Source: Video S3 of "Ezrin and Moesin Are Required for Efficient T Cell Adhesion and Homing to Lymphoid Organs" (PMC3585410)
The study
The authors make mouse CD4+ T cells lacking the actin-membrane linker proteins ezrin and moesin (ERM proteins), by deleting the ezrin gene and reducing moesin with siRNA (about 10-20% of moesin remains). They compare these cells with control T cells in adhesion and migration assays.

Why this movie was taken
It is part of the tests of how T cells interact with an endothelial layer under flow. A confluent monolayer of mouse 3B-11 endothelial cells (unlabelled, grey brightfield) was treated with TNF-α to raise VCAM-1. Previously activated T cells were mixed 1:1 and perfused on top: wild-type labelled with CMTMR (red), ERM-deficient with CFSE (green). The dyes only identify the two populations. Single panel, brightfield and fluorescence superimposed, 10× objective, 37°C, stated wall shear stress 0.5 dyne/cm²; flow direction not given. One image every 30 s; printed clock (min:s) runs from 00:00 to 40:30, although the caption says 1 hour. No scale bar. Arrows were added by the authors to point out selected cells.

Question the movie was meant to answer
How do T cells of each type behave on the endothelial monolayer under flow, and do the two types differ?

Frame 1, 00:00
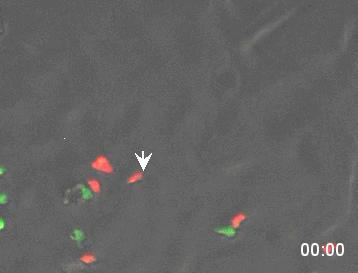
CD4+ T cells leave the blood by catching on inflamed endothelium, arresting through integrins (VLA-4 on VCAM-1, LFA-1 on ICAM-1), polarising into a leading edge and a rear uropod, crawling, and finally squeezing through the endothelial layer. Here TNF-α has primed the 3B-11 monolayer to raise VCAM-1, and gentle flow supplies the drag that adhesion must resist. Ezrin and moesin tie cortical actin to membrane proteins; in other work they stiffen the lymphocyte cortex and concentrate in the uropod. Losing them could therefore alter attachment, rear retraction, crawling or diapedesis, and mixing both genotypes exposes them to the same endothelium and shear.

At time zero, about half a dozen T cells of each type are already on the flat, low-contrast monolayer, so recruitment evidently began before the clock started and ERM-deficient cells can evidently attach. Several wild-type cells, including the arrowed one, are elongated or angular rather than spherical, suggesting that they have spread and perhaps polarised. One ERM-deficient cell, touching a wild-type neighbour, is also drawn out to a tapered end, so severe ERM loss does not abolish elongation, although drag could contribute. A still frame cannot show who is crawling or firmly held, nor reliably who lies above or beneath the endothelium.

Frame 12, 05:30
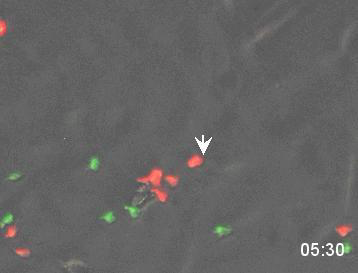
T cells of both genotypes are now clearly migrating, nearly all toward the same side of the field. This points to flow-guided crawling, since T cells in the authors' static assay on the same endothelial line show no common heading, and the direction is probably downstream. Downstream crawling would fit adhesion dominated by VLA-4 on VCAM-1: in other work CD4+ T cells under flow crawl downstream on VCAM-1 alone and upstream once ICAM-1 is present (PMC6527389). Isolated wild-type and ERM-deficient cells both advance roughly one cell length per minute, with changing outlines and tapered ends. That is far slower than free transport or typical rolling, so adhesions are probably being renewed at the front and released behind. Some shear-assisted sliding remains possible. Severe ERM loss therefore has not visibly stopped crawling here.

The arrowed wild-type cell advances more slowly and winds sideways; a second wild-type cell appears against it at 03:00, then they separate. Behind it, wild-type cells gather beside an unlabelled granular body that travels with them. The ERM-deficient cell touching that body also lags behind its isolated counterparts, so contact or towing may slow both types. The ERM-deficient cell now near mid-field has held on since 00:00 and crawled there from upstream, slightly faster than its wild-type neighbours. No cell demonstrably crosses the endothelium.

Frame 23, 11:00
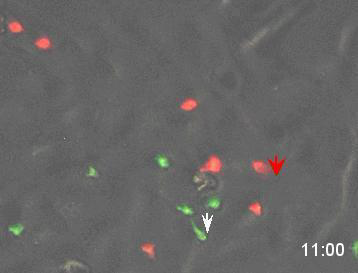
The arrowed wild-type cell has probably begun diapedesis but not completed it. From 08:00 its CMTMR-labelled area grows by about half and its leading side fades, while its trailing part stays brighter; by 11:00 it has partly drawn together again, with the front still faint. Nearby wild-type cells keep their signal, which argues against bleaching. A T cell sliding a flattened front beneath endothelium while its body remains above would look like this. The authors also change its arrow at 07:30, just before the dimming. It keeps moving forward more and more slowly, so it has not simply let go, but spreading or lying out of focus on top remains possible.

Adhesion is also turning over. The wild-type cell beside it is caught leaving: at 08:30 a faint, smeared image of it lies two to three cell lengths farther along the shared heading, and by 09:00 it is gone. It was almost certainly sheared off, which supports reading that heading as downstream. An ERM-deficient cell appears inside the field at 07:00 and a wild-type cell at 08:00, both probably caught from the flow, so ERM loss does not abolish capture.

The ERM-deficient newcomer, which the authors arrow, keeps its signal while crawling, nearly stalls from about 10:00 and by 11:00 draws out a long, thin rear. Slow tail release is one possible reason. Another ERM-deficient cell crawls to the edge without dimming.

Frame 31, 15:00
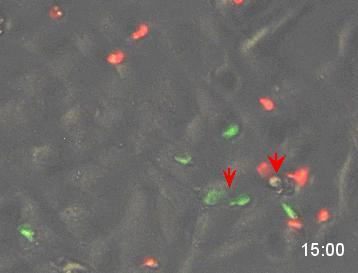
The arrowed ERM-deficient cell has now probably begun diapedesis, so crossing is probably not confined to wild-type cells. It pulls in its long rear, pauses while a wild-type cell brushes past, and rounds up at 13:00, when the authors change its arrow. Within the next 30 s its brightest CFSE signal falls by nearly half and its brightfield outline loses about half its contrast. By 15:00 it covers a broad, diffuse area and creeps forward slowly. The endothelium itself also starts to look more distinct around this time, so the focus or background may have shifted slightly, but other ERM-deficient cells stay compact and bright. Flattening beneath endothelium therefore fits best, although spreading on top is possible. Residual moesin, or a route that does not need ERM proteins, may suffice. This change is far more abrupt than the wild-type cell's gradual one, but with one cell of each that could be chance.

The arrowed wild-type cell stays dim and barely advances. A bright wild-type cell from the granular cluster overlaps it around 13:00, then apparently moves ahead, trailing a tapered rear. That passage suggests the two lie at different levels, though their identities blur during overlap. Elsewhere both genotypes keep crawling in the same direction, and the ERM-deficient cell beside the granular body breaks free and elongates.

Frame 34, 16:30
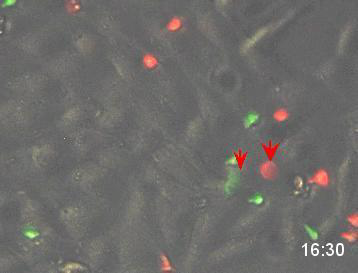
Both arrowed cells remain in their dim, spread state while compact neighbours of both genotypes keep crawling past, which strengthens the case that they lie flattened beneath the endothelium. The wild-type cell settles into a smooth, faint disc and barely advances, perhaps because it is now shielded from flow and confined. The ERM-deficient cell creeps about one cell length and reshapes from a broad patch into a band lying across the common heading, so it is still motile and deformable. A compact ERM-deficient cell catches up and touches it without dimming. Surface spreading remains possible.

Ahead, a bright wild-type cell draws out a rear process toward the granular body, and the two advance together, probably because its uropod is towing the body; lymphocyte uropods commonly hold other cells. Crawling speed varies within each genotype: one ERM-deficient cell far upstream nearly stalls, while a wild-type cell outpaces the ERM-deficient neighbour it touched. These few cells do not establish a genotype difference.

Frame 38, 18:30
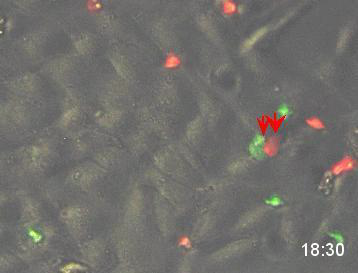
The two arrowed cells are now crawling across the common heading rather than along it. The wild-type cell, nearly stationary before, stretches sideways, narrows at its middle around 17:30, then gathers itself about one to two cell lengths away. The ERM-deficient cell covers slightly more ground diagonally, shortens from a band into a rounded patch and meets it. Compact neighbours mostly keep the shared heading, so the arrowed pair is probably shielded from shear and steering by other cues, as expected beneath endothelium.

At 18:00 the CMTMR signal drops out of the whole image, an imaging lapse. Compact wild-type cells remain visible in brightfield, but the arrowed one leaves no clear outline. This supports extreme flattening, though not on which side of the endothelium.

The compact ERM-deficient cell I described touching the arrowed one now travels within its outline, so it could be overlapping or a thicker part of that cell. Both genotypes evidently stay motile in this state.

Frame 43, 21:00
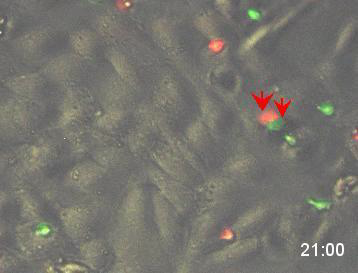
The arrowed pair keeps crawling across the shared heading, about two cell lengths in 2.5 min. They stay in contact, but the ERM-deficient cell swings from the upstream side of its wild-type partner round to its flank. Both remain motile and deformable while probably shielded from flow.

A small, bright ERM-deficient body separates from the arrowed cell from 20:30, leaving a more even, dim patch. It has a crisp brightfield outline that the pair lacks, so it was probably overlapping them from above; it may be the compact cell seen earlier, or a shed fragment.

A neighbouring ERM-deficient cell becomes fainter and changes shape from 19:00 to 20:30, then turns compact and bright again. It dims less than the arrowed cell did and keeps moving along the shared heading throughout, only somewhat slower, so brief flattening on the surface fits better than a failed crossing. A small, round CMTMR-labelled body with refractile granules, at about half the brightness of compact cells, also drifts downstream along the field edge without spreading. Dimming alone is therefore weaker evidence for diapedesis than I implied.

Another ERM-deficient cell appears at 19:30 and soon crawls, so it was caught from flow. One seen near the upstream edge at 19:00 has gone by then; if it is the same cell, it travelled about ten cell lengths in 30 s, as in rolling before arrest. Three freely crawling cells, two wild-type and one ERM-deficient, advance at similar speeds. The granular body keeps moving after its wild-type neighbour visibly pulls away, weakening my towing explanation.

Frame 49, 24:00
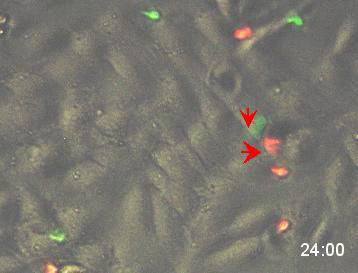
The ERM-deficient arrowed cell turns back against the common heading after 22:00, covering a little over one cell length upstream by 24:00 while spreading from a rounded patch into a broad, faint wedge. Its flattening and reversal strengthen the case for crawling beneath the endothelium, shielded from drag. However, CD4+ T cells can crawl upstream on ICAM-1 under flow in other work (PMC6527389), so direction alone is not proof. Its wild-type partner crosses the heading by one to two cell lengths, then nearly stops after 23:00; it is now somewhat brighter than at 19:00, so it may have thickened or partly resurfaced.

A wild-type cell appears at 21:30, probably caught from flow, and immediately crawls past the pair. The small ERM-deficient body beside them drifts faster, shrinks and disappears between 22:30 and 23:00, well inside the field. Detachment is likely, and its identity remains uncertain.

Freely crawling cells of both genotypes still overlap in speed, and a slow ERM-deficient cell far upstream has a similarly slowed wild-type counterpart. Severe ERM loss therefore still permits shape change, turning and crawling.

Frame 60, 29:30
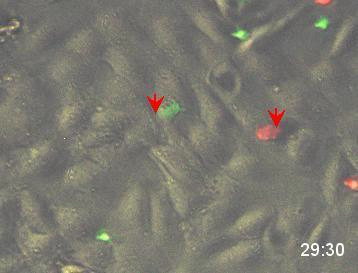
The arrowed ERM-deficient cell now sustains upstream crawling, leaving its wild-type partner and covering roughly five cell lengths against the common heading in 5.5 min. It moves about as fast as a typical surface crawler goes the other way, so drag cannot be pushing it. It narrows into a band parallel to neighbouring elongated endothelial cells around 26:00 to 27:00, then broadens, perhaps because their borders guide or squeeze it. Severe ERM loss leaves this cell able to renew adhesions and retract its rear.

The wild-type partner creeps upstream too, but only about one cell length, then turns across the heading after 27:30 and back downstream by 29:30. It stays broad and dim, which weakens my suggestion that it was resurfacing. Both cells probably remain beneath endothelium, free to turn.

Compact cells of both genotypes mostly continue downstream without dimming. One ERM-deficient cell nearly stalls while a wild-type cell passes it, but another crawls quickly, and a further ERM-deficient cell that appears near the field edge at 25:30, possibly caught from flow, soon crawls off.

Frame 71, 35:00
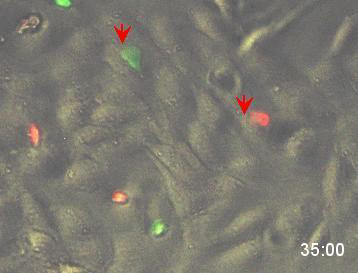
Both arrowed cells keep choosing their own paths, as expected of T cells sheltered beneath endothelium. The ERM-deficient cell persists upstream and across the heading for about three cell lengths. It narrows near 32:00, trails a tapered rear at 33:00, then broadens again. Its route roughly follows the long axes of neighbouring endothelial cells, which probably guide it; in other work neutrophils crawling beneath endothelium deform around endothelial focal adhesions (PMC8167051). Its wild-type partner nudges downstream, turns across the heading, then heads upstream from 32:00 by about one cell length. A faint margin leads and a brighter, rounder body follows, consistent with a thin front ahead of a thicker nucleus and rear.

Another wild-type cell appears rounded at 32:00, probably caught from flow, and immediately crawls downstream. A compact, bright wild-type cell that enters at 32:30 soon turns and by 35:00 is crawling almost straight across the heading. Surface cells can evidently leave the downstream path too, so an odd heading alone does not place a cell beneath the endothelium; the arrowed pair's dim, spread form and upstream travel carry more weight.

An ERM-deficient cell nearby slows and rounds, but two others leave downstream: one at somewhat more than a cell length per minute, the other after nearly stalling until 32:00. Speed therefore still varies within the ERM-deficient population, and no new cell clearly spreads and dims.

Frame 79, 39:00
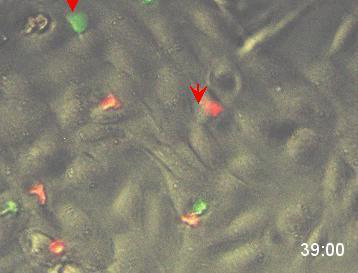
The arrowed wild-type cell now also commits to upstream crawling, covering two to three cell lengths in 4 min with a faint, spread front and a brighter rear. Its ERM-deficient counterpart goes about three cell lengths upstream and across the heading, repeatedly drawing in a tapered tail. Both genotypes can therefore sustain polarity against the heading of surface crawlers, as expected if they are beneath the endothelium, though upstream crawling on top remains possible.

Above the monolayer, adhesion appears briefly reversible. One wild-type cell appears mid-field at 35:30, crawls quickly for about three cell lengths, pauses at 38:00 and is gone by 38:30, well inside the field; another is present only at 37:30. Both were probably caught and then sheared off, so arrest on this endothelium can fail in cells with normal ERM proteins.

The wild-type cell that was crossing the heading swings back downstream by 37:00. Another wild-type cell speeds up after 37:30, catches a slower ERM-deficient cell and touches it. Yet another ERM-deficient cell, along the field edge, keeps pace with fast wild-type crawlers, so that slowness is not shared by all ERM-deficient cells. No newcomer spreads and dims.

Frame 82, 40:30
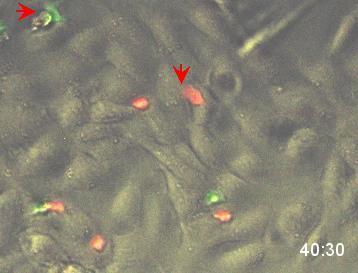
By the last frame both arrowed cells are still crawling upstream, so probable diapedesis has left each genotype motile and polarised for more than 25 min. The wild-type cell advances about one cell length and elongates along its path. Its signal becomes more even from front to rear, but it still covers more area than compact surface cells, so it has reshaped rather than clearly resurfaced; it may still never have been beneath the endothelium. The ERM-deficient cell reaches a granular body and its CFSE signal becomes a crescent around it. Either it slides beneath the body, which masks its dye, or it presses against it at the same level.

On the surface, both genotypes continue downstream. A wild-type cell pulls ahead of its ERM-deficient neighbour, while another ERM-deficient cell catches up with and touches a wild-type cell. Nothing newly dims.

Severe ERM loss thus permits adhesion under flow, crawling and probably crossing. With one followed cell per genotype, only counts of attachment, detachment and crossing could reveal a difference in efficiency.

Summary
Activated T cells catch on VCAM-1-bearing inflamed endothelium, resist shear through integrins, crawl as polarised cells and may squeeze through the monolayer. Both genotypes were attached at 00:00. By 05:30, isolated cells of each crawled about one cell length per minute along a shared heading, which a wild-type cell caught leaving at 08:30 supports as downstream. The authors' arrowed wild-type cell spread and dimmed gradually from 08:00, front first; an arrowed ERM-deficient cell did so abruptly from 13:00 to 13:30, also losing much of its brightfield outline, while compact neighbours stayed bright. Both probably flattened beneath endothelium.

The pair then left the common heading, met by 18:30 and stayed in contact through 21:00. The ERM-deficient cell turned upstream after 22:00 and crawled about five cell lengths between 24:00 and 29:30; the wild-type cell wandered, then headed upstream from 32:00. Both were still moving at 40:30. Meanwhile surface cells of both genotypes kept crawling downstream, newcomers of both appeared, and three wild-type cells vanished inside the field (08:30 to 09:00; 37:30 to 38:30), probably sheared off. Severe ERM loss therefore left adhesion, polarity and tail retraction working in these cells.

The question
The movie answers partly. It shows that wild-type and ERM-deficient cells both hold on under flow and crawl, with strongly overlapping speeds: typical tracks of either type run at a little under one cell length per minute, although the longest stalls were in ERM-deficient cells. It suggests that both can cross: one cell of each becomes broad and dim (wild-type from 08:00; ERM-deficient by 13:30), then moves independently of most surface crawlers (21:00 to 40:30). I see no consistent genotype difference. The ERM-deficient cell dimmed later and faster, but one selected cell per genotype cannot establish a difference. About five or six wild-type and two or three ERM-deficient newcomers appear away from the field edges, too few to compare capture. Crossing itself is inferred, because the images do not resolve depth. Capture, detachment and crossing rates would need counts from many fields.

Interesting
1. Both probable transmigrants crawl upstream (ERM-deficient 22:00 to 29:30; wild-type 32:00 to 40:30), while surface cells go downstream. Shelter from drag could free their steering, or they could be crawling upstream on ICAM-1, as CD4+ T cells do under flow in other work (PMC6527389). I am confident of the direction, not the cause. Confocal depth imaging, flow reversal and LFA-1 or ICAM-1 blockade would separate these.

2. Neither dimming nor an odd heading alone marks diapedesis. A second ERM-deficient cell fades and recovers while still moving downstream (19:00 to 21:00), and a compact, bright wild-type cell crawls across the heading (33:00 to 36:00). Both are probably surface behaviour; confidence is moderate. Imaging labelled endothelial junctions in three dimensions would show whether such cells ever enter a gap.

3. The ERM-deficient cell's route roughly follows the long axes of endothelial cells (26:00 to 35:00). Borders or matrix beneath may guide it, and neutrophils under endothelium deform around focal adhesions in other work (PMC8167051); confidence is moderate for one track. Comparing many tracks with labelled junctions, focal adhesions and matrix, on aligned and randomly oriented monolayers, would test this.

